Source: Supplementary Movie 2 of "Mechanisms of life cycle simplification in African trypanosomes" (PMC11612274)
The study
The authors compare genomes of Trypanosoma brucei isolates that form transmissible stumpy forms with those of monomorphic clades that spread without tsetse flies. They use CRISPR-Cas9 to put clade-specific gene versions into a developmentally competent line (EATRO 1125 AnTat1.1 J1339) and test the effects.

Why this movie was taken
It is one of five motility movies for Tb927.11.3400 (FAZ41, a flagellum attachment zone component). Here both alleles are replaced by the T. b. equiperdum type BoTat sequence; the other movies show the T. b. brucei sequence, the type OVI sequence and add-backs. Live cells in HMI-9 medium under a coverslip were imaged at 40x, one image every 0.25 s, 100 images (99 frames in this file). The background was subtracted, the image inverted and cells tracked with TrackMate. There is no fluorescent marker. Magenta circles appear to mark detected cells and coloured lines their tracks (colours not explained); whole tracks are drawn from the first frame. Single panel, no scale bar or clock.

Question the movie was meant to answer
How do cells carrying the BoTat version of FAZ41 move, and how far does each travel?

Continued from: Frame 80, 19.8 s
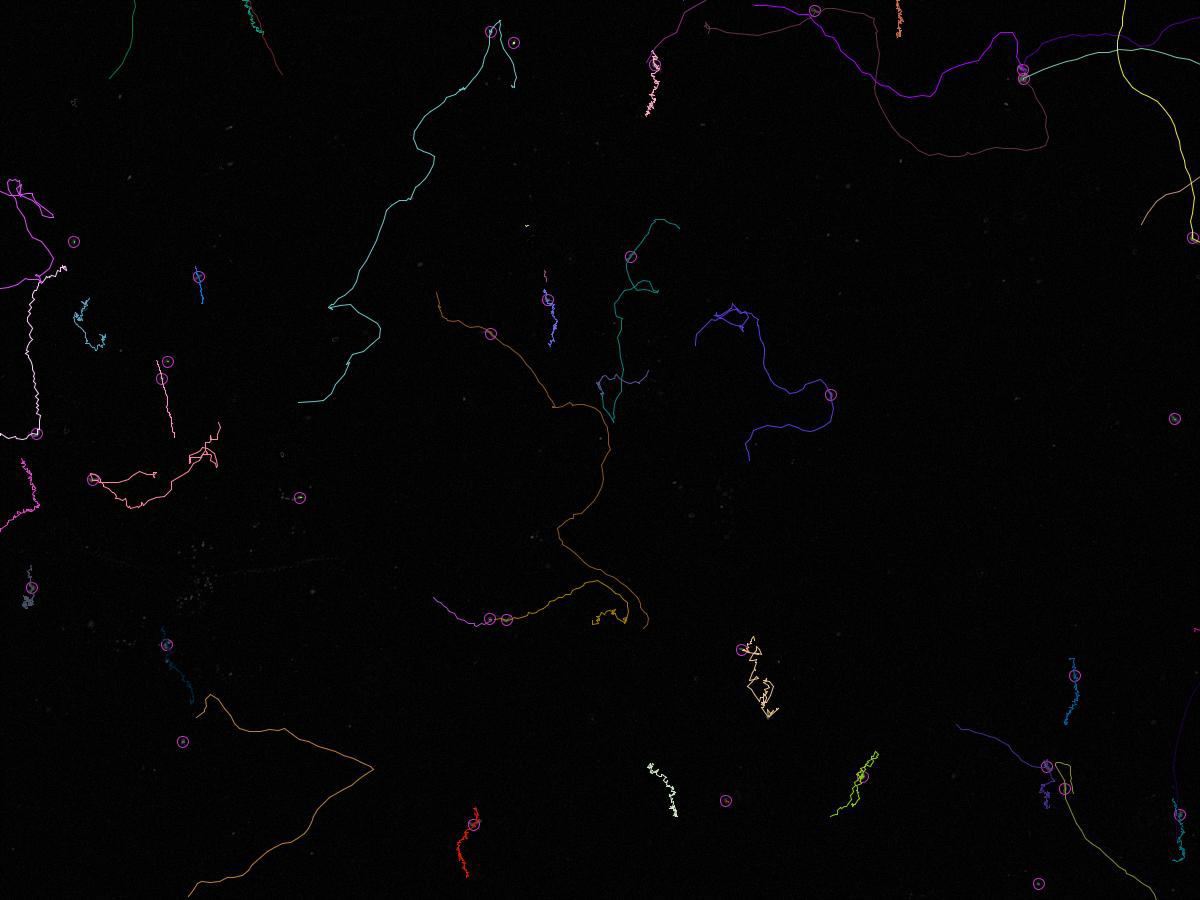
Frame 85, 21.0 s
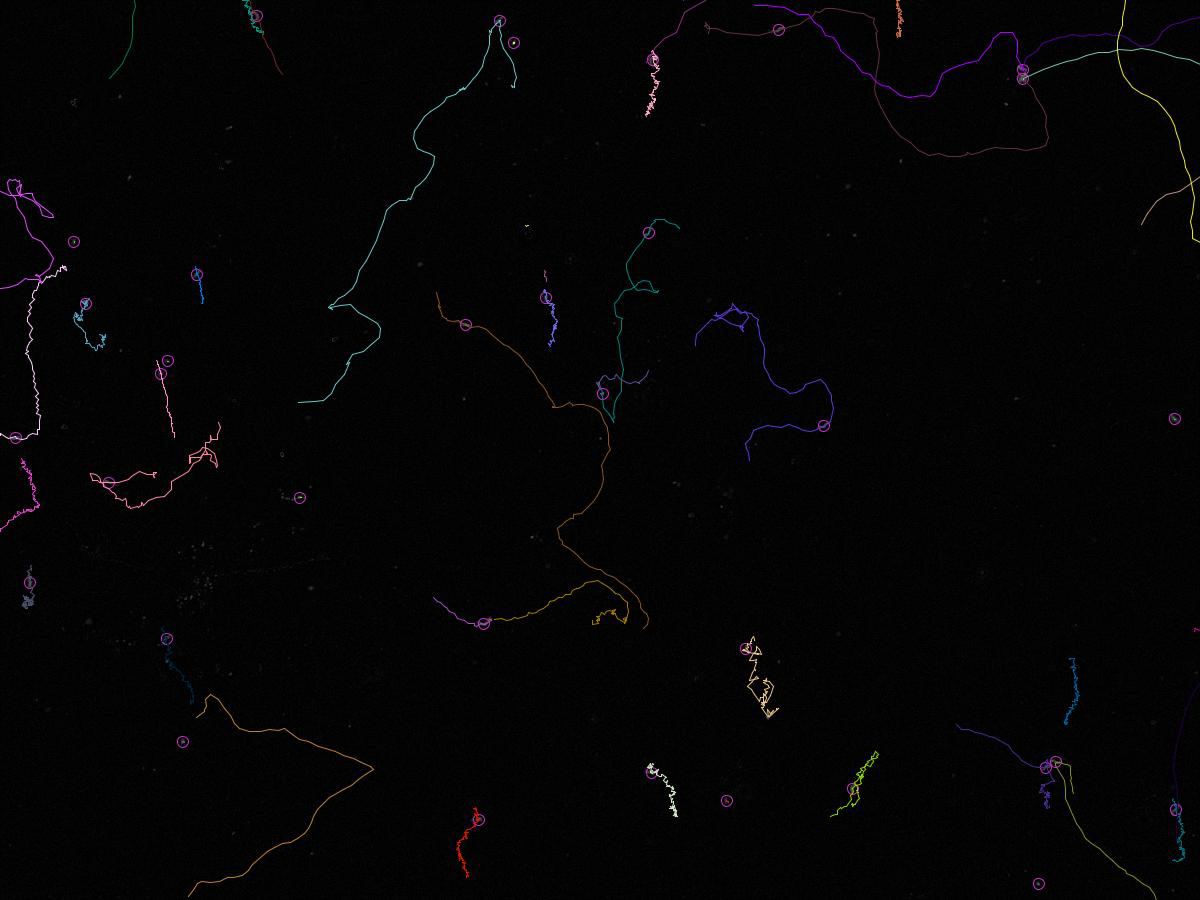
BoTat FAZ41 cells now show turns ending in different states. The cell that left the sharp V shortens its steps progressively and is nearly stationary by 21.0 s, just before another bend; its tip-to-base beating is probably weakening or being interrupted again. The cell on the broad bend instead swings onto an almost opposite heading without a visible stall, supporting gradual steering, although it is undetected at 20.5 s. The swimmer beyond the wide loop lengthens its steps, and the zigzag-path cell takes one long step to its apex by about 20.5 s and stands still there.

The jagged-path cell that moved against the drift has turned roughly a right angle and makes clear headway toward the nearby edge. Passive flow cannot explain that, so its weak propulsion is real.

Two close encounters occur. The slow swimmer reaches the fixed detection at about 20.0–20.5 s and moves across it without losing pace; only one outline is detected meanwhile, so they may touch or lie at different depths. Near the lower edge, the faster swimmer meets a slow cell: their detections merge at 20.2–20.8 s and are separate again at 21.0 s. Which cell left on which side cannot be read from the tracks alone.

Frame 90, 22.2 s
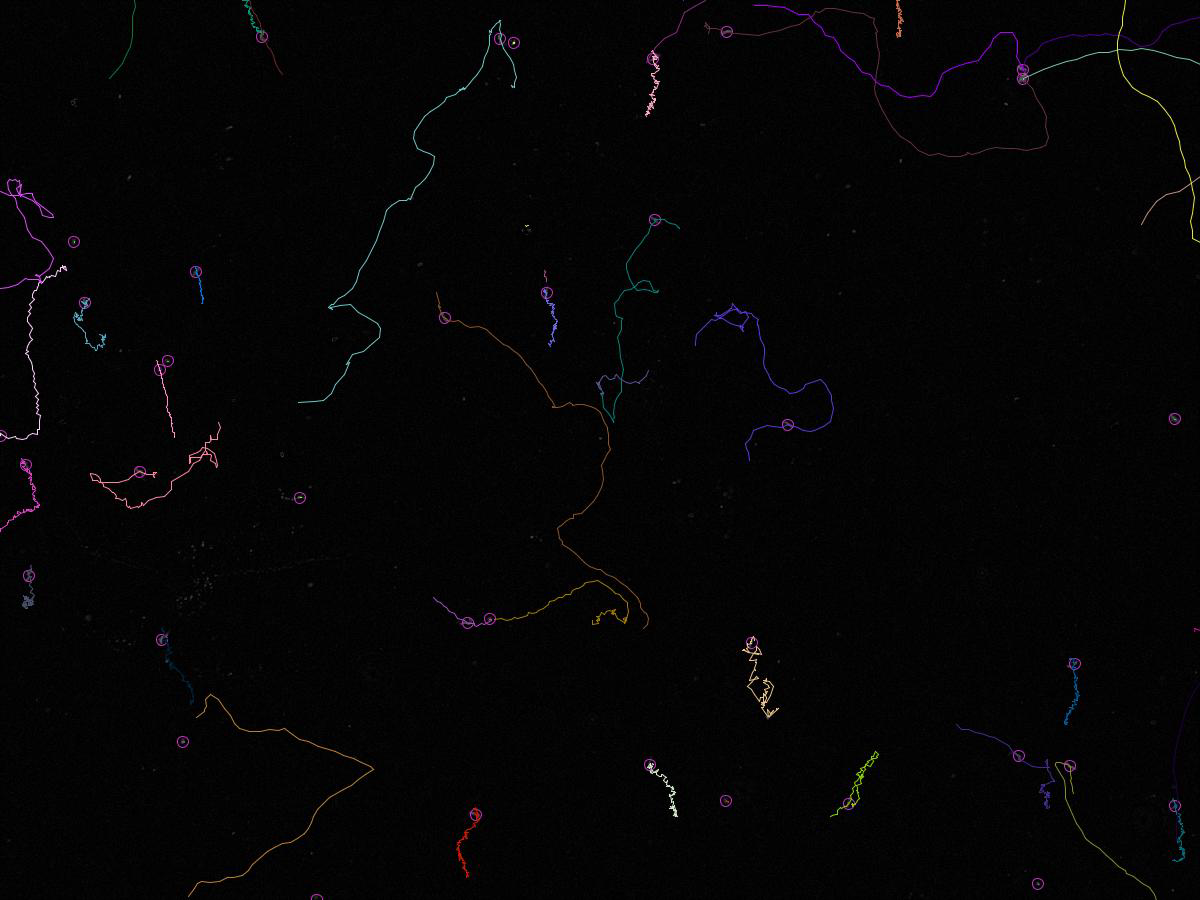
BoTat FAZ41 cells are turning out of pauses, and contact does not hold them. The slow swimmer is clear of the fixed detection from about 21.5 s and draws away on the far side at an unchanged pace, while the detection stays put. This argues against adhesion, although the track changes there and its identity is inferred.

The zigzag-path cell leaves its apex almost opposite to its climb. This is its sharpest change of course yet, either a turn-about or backing by base-started waves. The cell from the broad bend holds its reversed heading, whereas the cell that left the sharp V only creeps through its bend, so its thrust is still weak.

The two cells that met near the lower edge now move apart at every step. The track assigned to the slow cell departs at nearly the swimmer's earlier pace, while the track assigned to the swimmer advances slowly. Contact could have redirected both, but it is likelier that TrackMate swapped them while their outlines were merged.

The self-propelled jagged-path cell reaches the field's edge, cutting its distance short.

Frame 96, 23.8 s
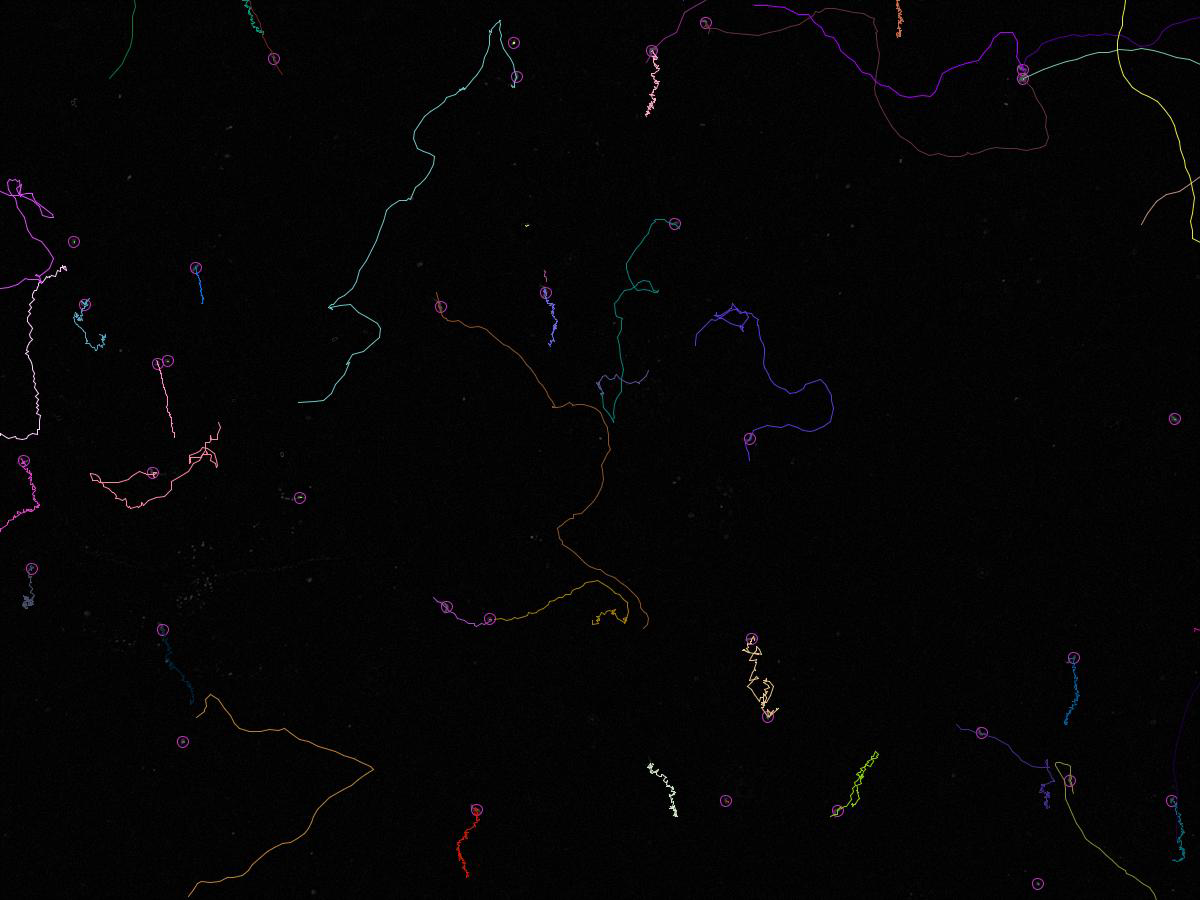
BoTat FAZ41 cells still split between runs that follow a turn and runs that are fading. The zigzag-path cell swims down its new arm past the neighbouring fixed detection, which stays put, so its sharp change of course became a directed run. The cell from the broad bend holds its heading until about 23.5 s, then turns in its last step. The swimmer beyond the wide loop stalls from about 23.0 s and the runner that had stalled at a corner slows to a creep, probably because tip-to-base beating is weakening or interrupted.

The cell that left the sharp V inches out of its bend, its thrust still low.

After the meeting near the lower edge, the track assigned to the slow cell runs fast and steadily, while the supposed swimmer moves slowly. That exchange of pace strengthens the case for a TrackMate swap over a collision effect.

In the tangled path, a distant second detection returns, again favouring two objects.

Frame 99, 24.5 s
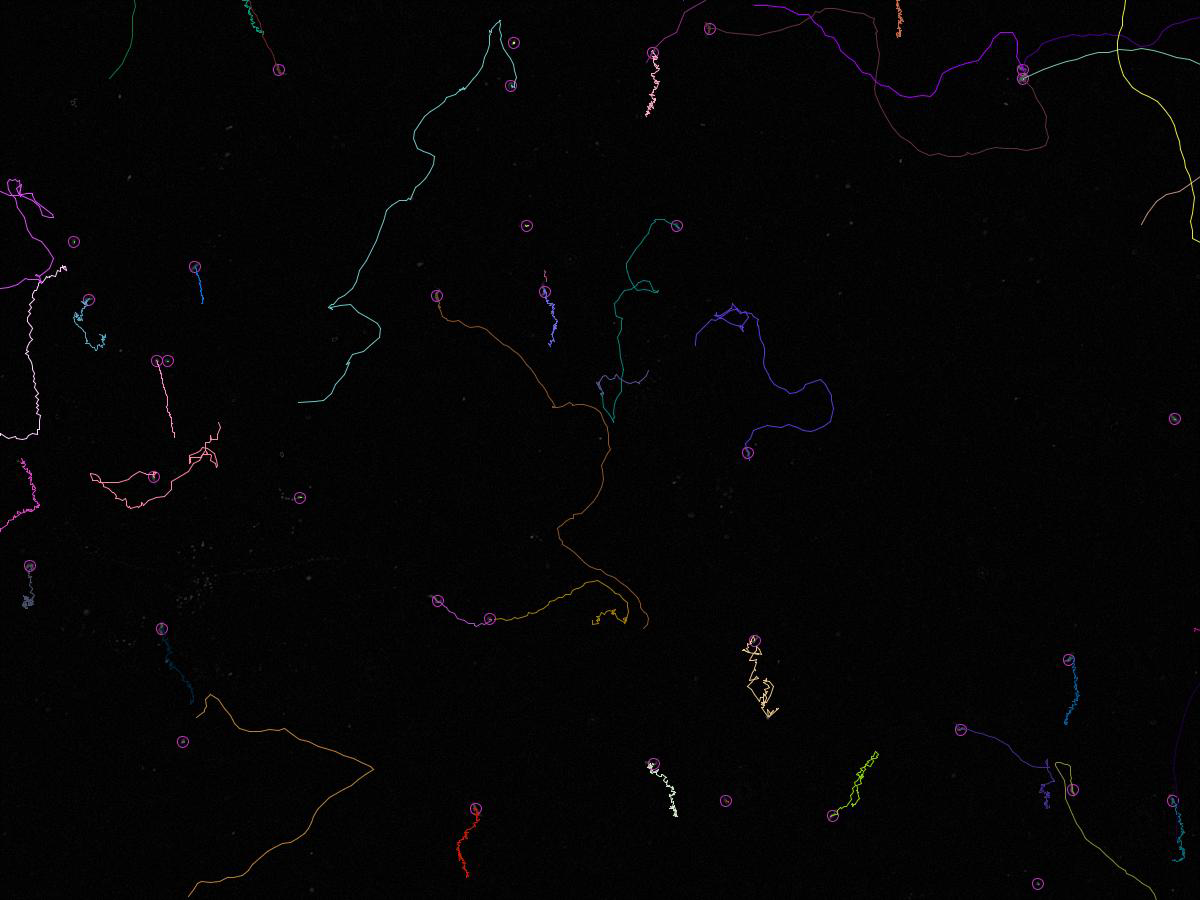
BoTat FAZ41 cells end the movie in different motility states, as expected if each flagellum sets its own beat. The track assigned to the slow cell after the lower-edge meeting keeps advancing at every step, while its partner makes smaller steps, so the exchange of pace persists. The cell from the broad bend turns onto a new heading and then advances in short steps. The runner that stalled at a corner creeps, then lengthens its last step, perhaps as tip-to-base beating regains dominance.

The cell that left the sharp V shuffles at the end of its path and the swimmer beyond the wide loop stays stalled, while the zigzag-path cell slows after leaving its neighbouring fixed detection.

Overall, BoTat FAZ41 permits persistent swimming and repeated reorientation. Whether it changes speed or persistence requires comparison with the other FAZ41 movies, allowing for drift, split or swapped tracks and cells leaving the field.

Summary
Each trypanosome swims with one flagellum, and the FAZ fastens it along the body so that its beat bends and turns the cell. Tip-to-base waves usually pull the cell forward; base-started waves or strong bending can reorient it. Beats were not resolved here, so these links are inferred.

BoTat FAZ41 cells alternated runs, pauses and turns, out of step with one another. The zigzag-path cell steered smoothly at about 3–4 s, stopped and turned at 4.5–5.5 s, paused without a large turn at 9–10 s and 15.5–16.8 s, and turned almost back after 21 s. Another cell turned sharply at about 6.5 s. The fast cell almost stopped at 11.5 s and was at full pace again by 12.0 s. Cells in knotted paths began runs at about 9.5 and 12.5 s; one had made only a brief dash at 7.8 s. Many short-path cells crept together, probably with the medium, while fixed objects stayed put. By 24.5 s some cells were still advancing and others had stalled.

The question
The movie answers this partly. BoTat FAZ41 cells can swim directionally and reorient repeatedly. Comparing 0.0, 12.8 and 24.5 s, the zigzag-path cell and another long-path runner each end about a third of the field's width from their start, roughly six times the displacement of typical short-path cells, whose movement is mostly shared drift. Others tumble or shuffle, as at 7.2 s.

Absolute distances cannot be given without a scale bar. Cells leaving the field and split tracks shorten distances, a probable swap at 20.2–21.0 s misassigns two later paths, a circle that hopped to a fixed object exaggerates one tangled path, and drift adds to all. The companion movie of T. b. brucei FAZ41 cells also mixes runners with slow cells that share a drift, so neither feature is peculiar to BoTat. With one field each and different cell numbers, the movies alone do not show whether BoTat changes speed or persistence.

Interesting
1. One cell used gradual steering and stop-and-turn reorientation within seconds. These may reflect asymmetric bending and wave reversal, respectively. I am confident of the paths, but not of the mechanism. In other work, a T. brucei cell stopped briefly when beating was discontinued and backed up with base-to-tip beats (PMC4752354). High-speed imaging, with a marked flagellar tip, would test it in both BoTat and T. b. brucei FAZ41 cells.

2. Shuffling cells could become runners, while many others never clearly outpaced the drift. Poor motility may therefore be partly a temporary state, and partly a property of some cells, such as dividing cells with two flagella. The switches are fairly clear; the cause is a guess. Longer, drift-corrected tracking with kinetoplast and nucleus staining could separate these.

3. Swimmers met fixed objects with different outcomes. Two turned by about a right angle or more at the same fixed pair, at about 6.8–7.0 and 10.8–11.0 s. One waited about four seconds beside another object, without following the drift, before leaving at 8.2–8.8 s. A fourth crossed a third object after 20 s without losing pace. Contact may deflect or briefly hold some cells, but they could have been at different depths, and track changes make identities uncertain. Three-dimensional imaging of individually labelled cells would show whether they touch.

